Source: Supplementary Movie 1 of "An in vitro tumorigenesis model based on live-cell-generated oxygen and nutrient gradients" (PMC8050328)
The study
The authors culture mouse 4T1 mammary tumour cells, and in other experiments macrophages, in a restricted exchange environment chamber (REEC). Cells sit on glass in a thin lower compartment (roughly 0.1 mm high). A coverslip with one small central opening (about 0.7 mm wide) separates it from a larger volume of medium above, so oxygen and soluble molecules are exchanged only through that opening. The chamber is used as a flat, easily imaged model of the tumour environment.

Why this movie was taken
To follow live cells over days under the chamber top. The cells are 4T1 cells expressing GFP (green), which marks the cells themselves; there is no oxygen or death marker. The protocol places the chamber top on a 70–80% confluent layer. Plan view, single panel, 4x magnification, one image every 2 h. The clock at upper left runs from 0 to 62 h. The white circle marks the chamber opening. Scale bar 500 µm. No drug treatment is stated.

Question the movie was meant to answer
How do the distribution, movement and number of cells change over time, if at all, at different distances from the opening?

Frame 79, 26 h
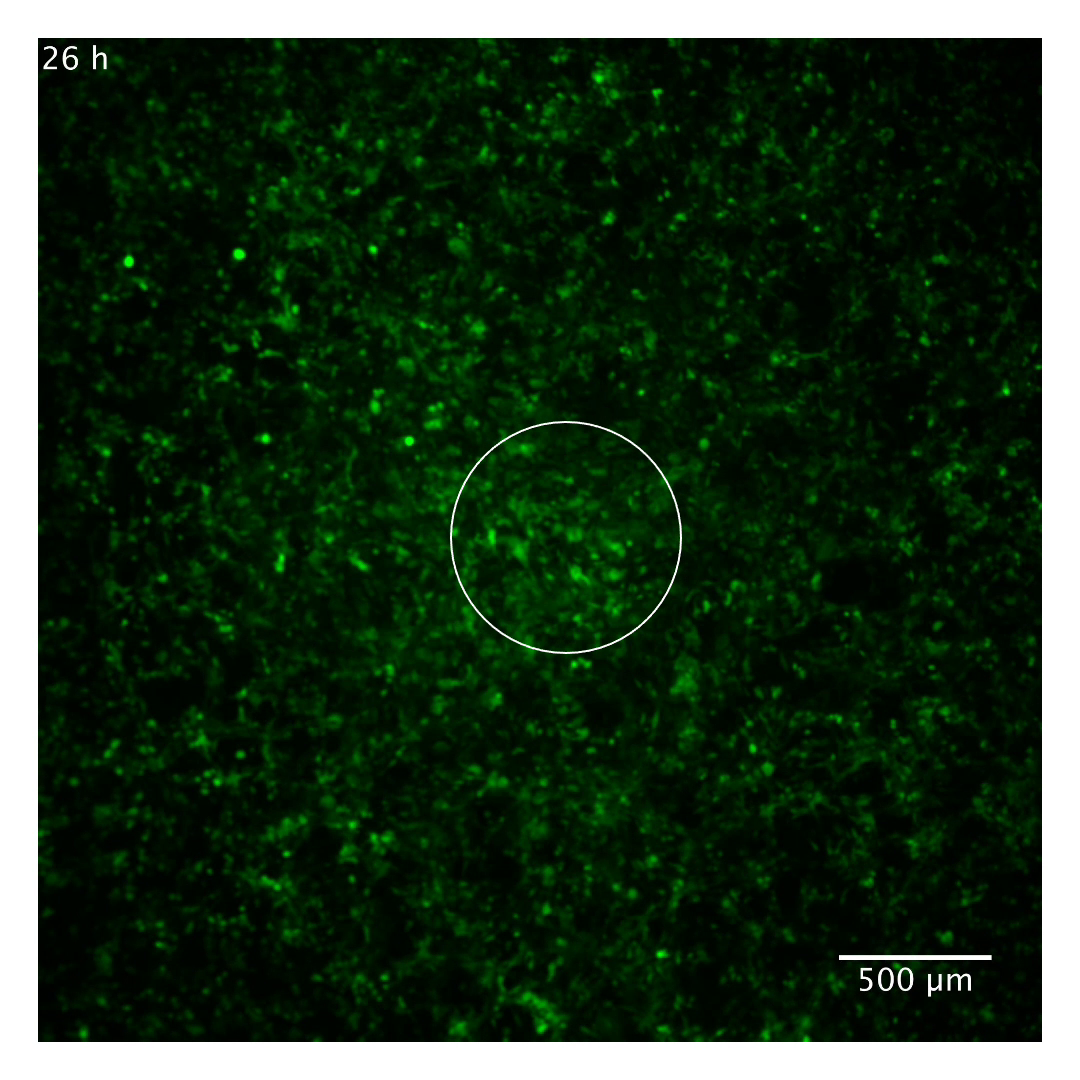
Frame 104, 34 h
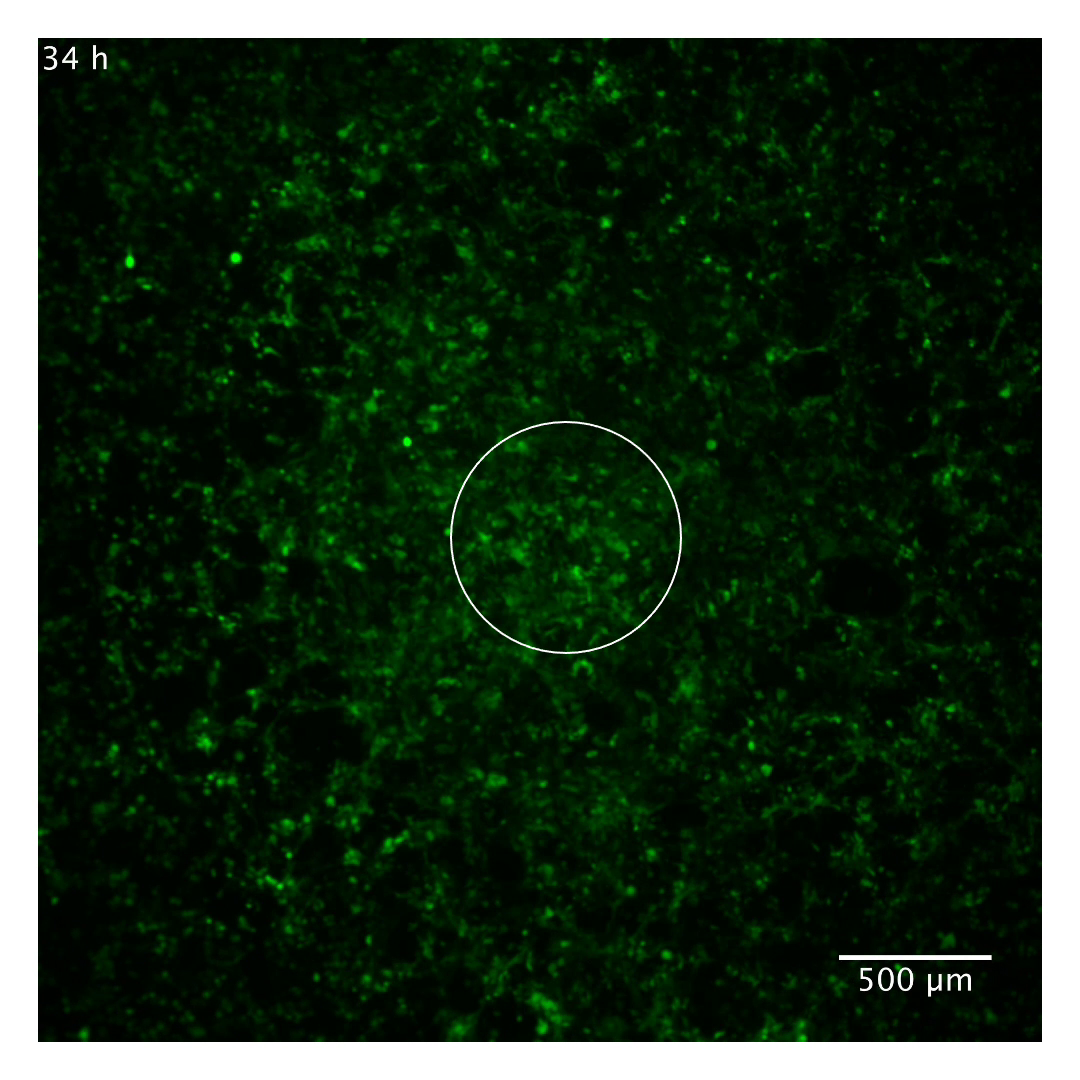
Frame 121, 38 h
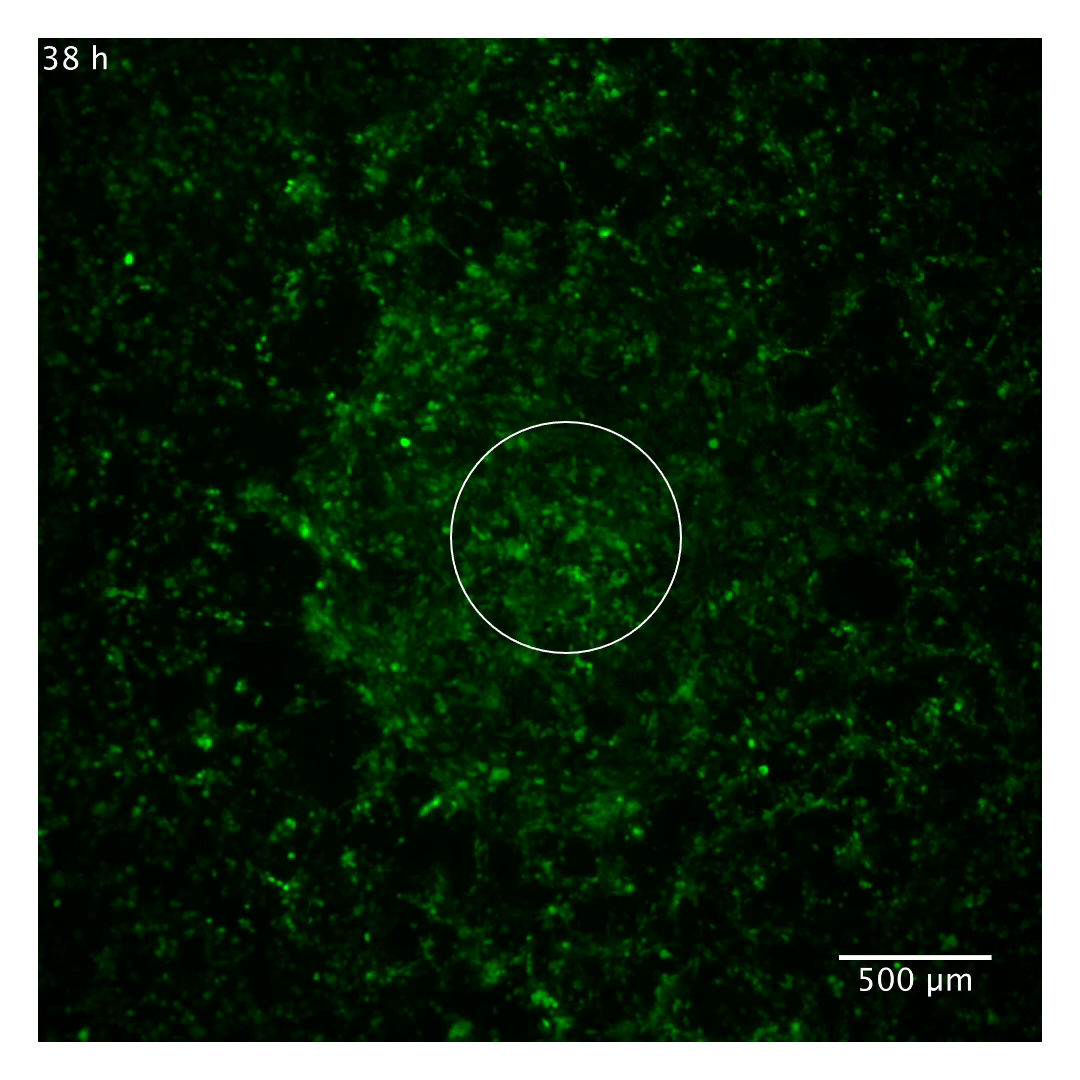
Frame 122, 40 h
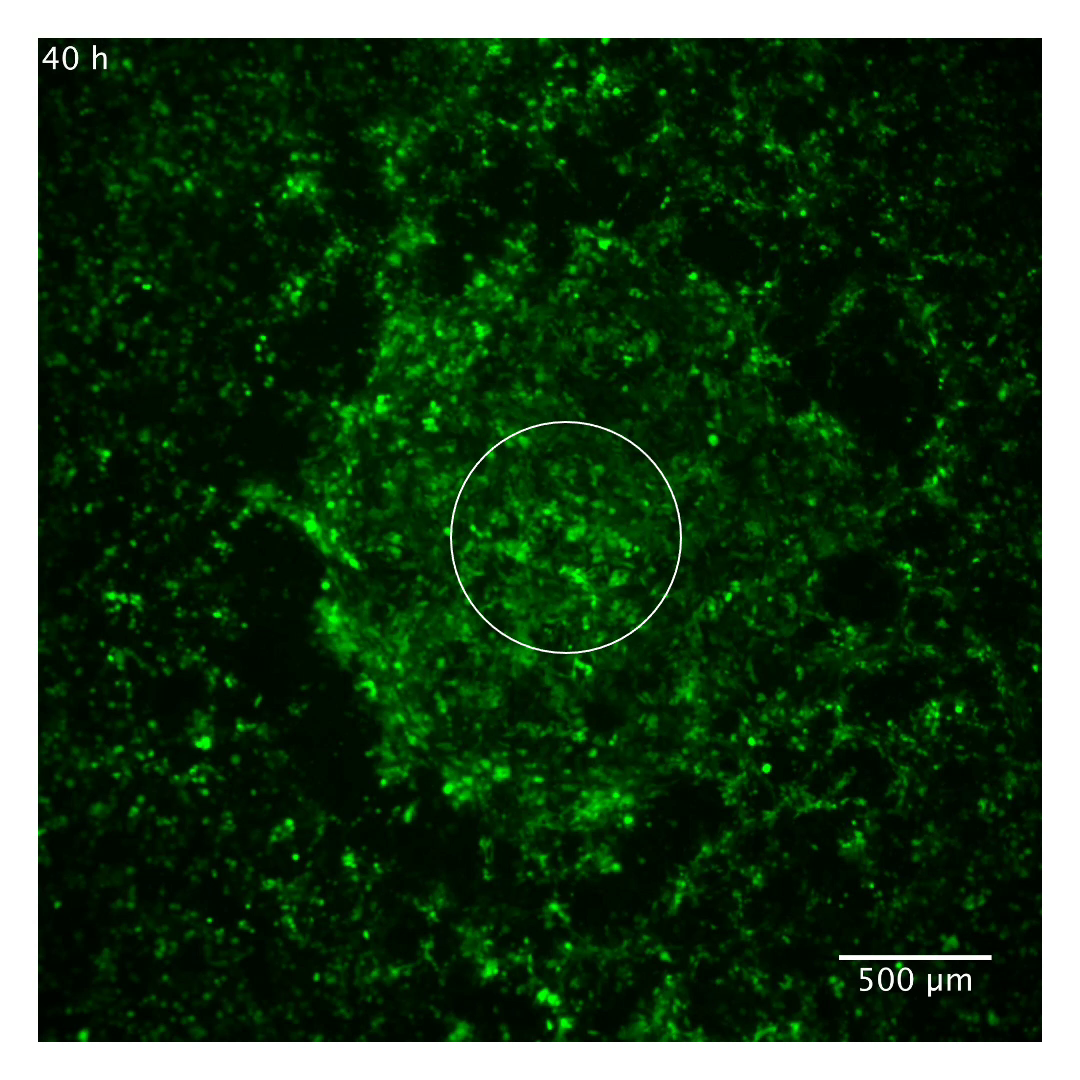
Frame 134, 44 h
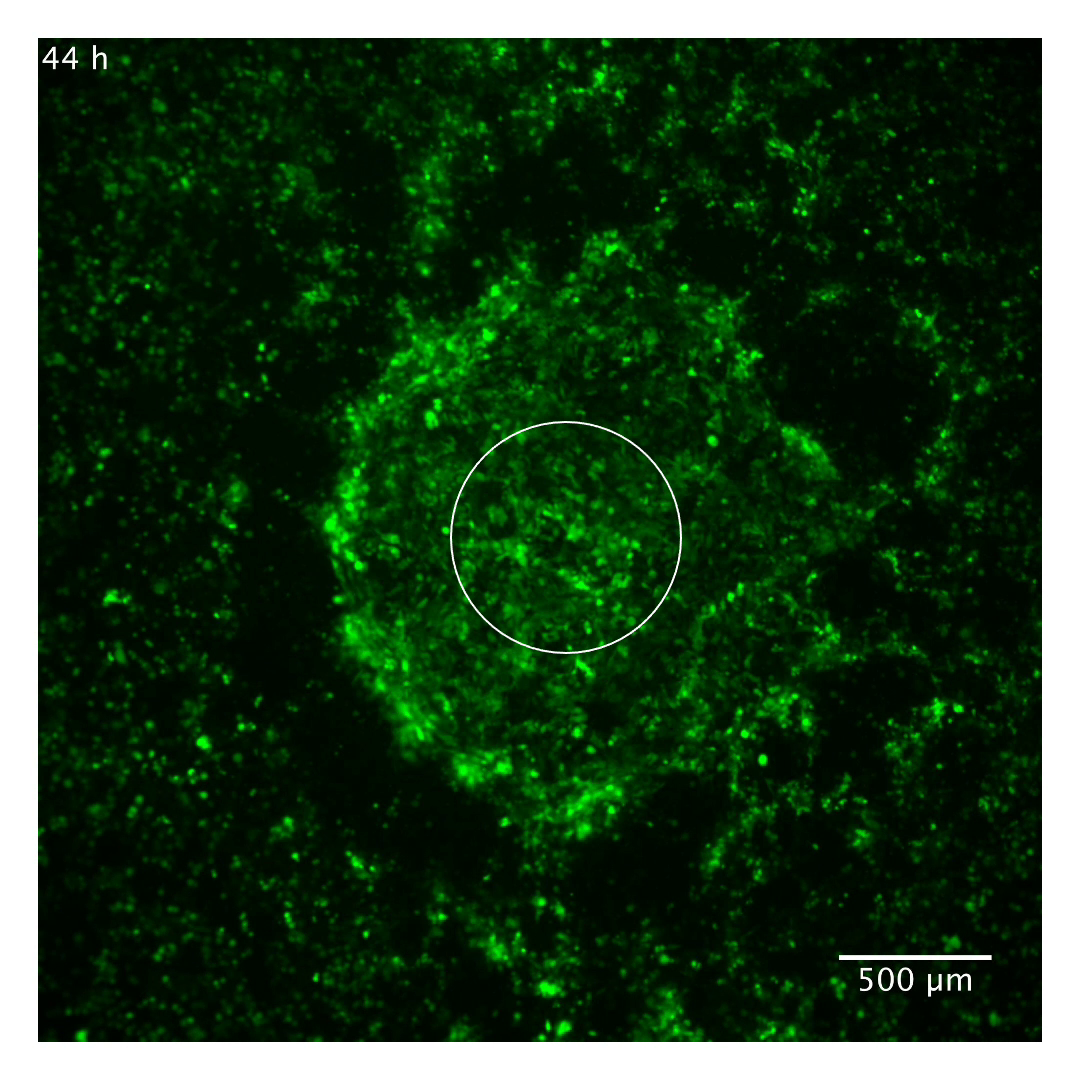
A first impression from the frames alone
A long quiet period ends in abrupt rupture that resembles dewetting of a cohesive sheet. Seen: for about 28 h the outer layer keeps its clusters and gaps. Rounded gaps then sharpen or open by 32-34 h, merge into a crescent by 38 h, and nearly encircle the island by 44 h, with cells gathering in a bright edge. Known: cohesive epithelial layers can actively dewet when contractility exceeds grip on the substrate. Chemotaxis alone would more naturally give gradual thinning from the outside. Inference: poor exchange may slowly weaken adhesion or raise tension until a threshold is crossed, so the gradient sets where the sheet tears and mechanics set how fast.

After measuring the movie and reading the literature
Cell layer wakes and parts in a ring
In one movie, tumour cells far from the chamber's only opening hardly move for about 28 hours, then start moving toward the opening, first in a middle ring, leaving a bare band behind; delayed migration explains this best, but tearing of the layer is not ruled out.

What makes the layer part cannot be decided from this movie: there is one chamber, no tension, oxygen or death readout, no inhibitor and no single-cell tracks. What happens can be measured.

Far from the opening, where exchange is poorest, the tumour cells are almost frozen for more than a day. Images two hours apart correlate at about 0.91-0.97 in most intervals from 2 to 28 h beyond about 320 µm from the rim, against 0.70-0.83 under the opening. Then the arrest ends. Gaps in the 471-821 µm ring rise from about 2% to 28% between 32 and 44 h, cells flow inward at up to 8 µm/h, and a dense edge forms. So the first reader's sequence is real, but growth is smooth and accelerating rather than a snap, and the jump in appearance at 38-40 h is partly a brightness step.

Motion is released first in a middle ring, 500-700 µm beyond the rim: before nearer and farther bands in 12 of 12 sectors at 15% and 50% loss, and in 10 of 12 with 2 ties against the far band at 30%.

Is it a tense sheet tearing? The tests are mixed. Against: on average only the opening-facing side of gaps recedes, the inner side being faster in 57 of 66 gap-intervals. Motion is barely coordinated beyond about 150 µm, though an added 3 µm/h coherent flow was detectable. Three of 5 early gaps had not grown by 38 h. Hole opening in contractile muscle sheets is about twenty times faster. For: both sides recede in 7 of 18 gaps at 38 h and in 16 of 66 gap-intervals, and edges facing gaps outrun cells at the same radius. Local tension may contribute.

Delayed migration remains the better account at about 60%, with tearing at about 25%. GFP signal shifts inward first, and distant cells disappear mainly after 40 h. Oxygen as the cue is inference from other confined breast cells. The paper's mesenchymal-shift trigger fits poorly, because in high glucose the marker ratio is flat to 36 h.

The paper already reports migration starting nearly simultaneously at 32 h and ending at 60 h. Its fixed cells are patchy from 2 to 6 h, not one sheet. Supplementary Fig. 5, on death, was not in the supplied files. What is left as new is the mid-ring start, in one movie, with no second disk-formation movie to repeat it.

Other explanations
R1. Active dewetting or tearing of a tense layer, about 25% (raised from 15%). For: rounded gaps with stretched strands; two-sided recession in 7 of 18 gaps at 38 h and 16 of 66 gap-intervals; edge speed-up; a compact E-cadherin-rich disk with a sharp edge in 5 mM glucose at 24 h (Supplementary Fig. 8a). Against: 50 of 66 gap-intervals are not two-sided; no long-range coherence; hours-long smooth growth; 3 of 5 early gaps had not grown by 38 h; fixed samples are patchy, not one sheet, at 2 h and 6 h. Tension against a stuck outer layer would also look one-sided.

R2. Local death and detachment as main cause of the gaps, about 10%. For: small round cells outside; spot density beyond 621 µm down by about 70% from 32 to 60 h; the paper reports death. Against: early gaps coincide with inward flow and inward transfer of GFP share (0.134 to 0.218 at 321-471 µm, 0.181 to 0.112 at 621-821 µm, 32-44 h); distant losses come mainly after 40 h.

R3. Display, focus or drift artefact, or an undocumented disturbance near 30 h, about 5% together. Drift is at most 1 px per step and sharpness changes smoothly; handling is not documented.

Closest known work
PMC8050328 (source; passages and figures opened) is nearest: same movie, onset at 32 h, stop at 60 h. Left over: the mid-ring start and the gap-by-gap behaviour.

PMC6208388 (opened, passages): MCF10A cells confined under a coverslip make their own hypoxia; border cells detach and migrate to oxygen from 4 h. Differs: outward from a cluster, short delay.

PMC9667613 (opened, passages): breast tumour cells do the same, 0.42 µm/min, directionality 0.81. Differs: geometry; I did not establish whether 4T1 was tested.

PMC8378850 (opened, passages): Dictyostelium form a dense moving ring within 30 min under a coverslip. Differs: organism, direction, timescale.

PMC10008632 (opened, passages): contractile smooth muscle sheets open holes, then dewet, peaking near 150 µm/h. Differs: roughly 20 times faster than here.

PMC13469578, PMC11525174 (hole formation, rupture) and PMC7769172, PMC9755289 (hypoxia under coverslips): search summaries only. Perez-Gonzalez 2019, Douezan 2012 and the 2018 chamber paper (Hoh et al.) were seen only as citations.

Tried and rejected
Raw brightness as evidence of sudden change: contaminated by the 38-40 h step. Flat-then-linear rupture: fits far worse than smooth growth. My own earlier claim that gaps open on one side only: withdrawn, since 7 of 18 open on both sides at 38 h. My earlier claim that several early gaps stayed unchanged: narrowed to 2 of 5 about unchanged, 1 shrunk, 2 grown. Vimentin timing as support for migration: withdrawn, since the high-glucose ratio is flat to 36 h. Rise in long-range coherence: only small and transient, with a positive control. Sector edge radius for edge-speed laws: too noisy. Fine gap-edge profiles missed the smallest gaps.

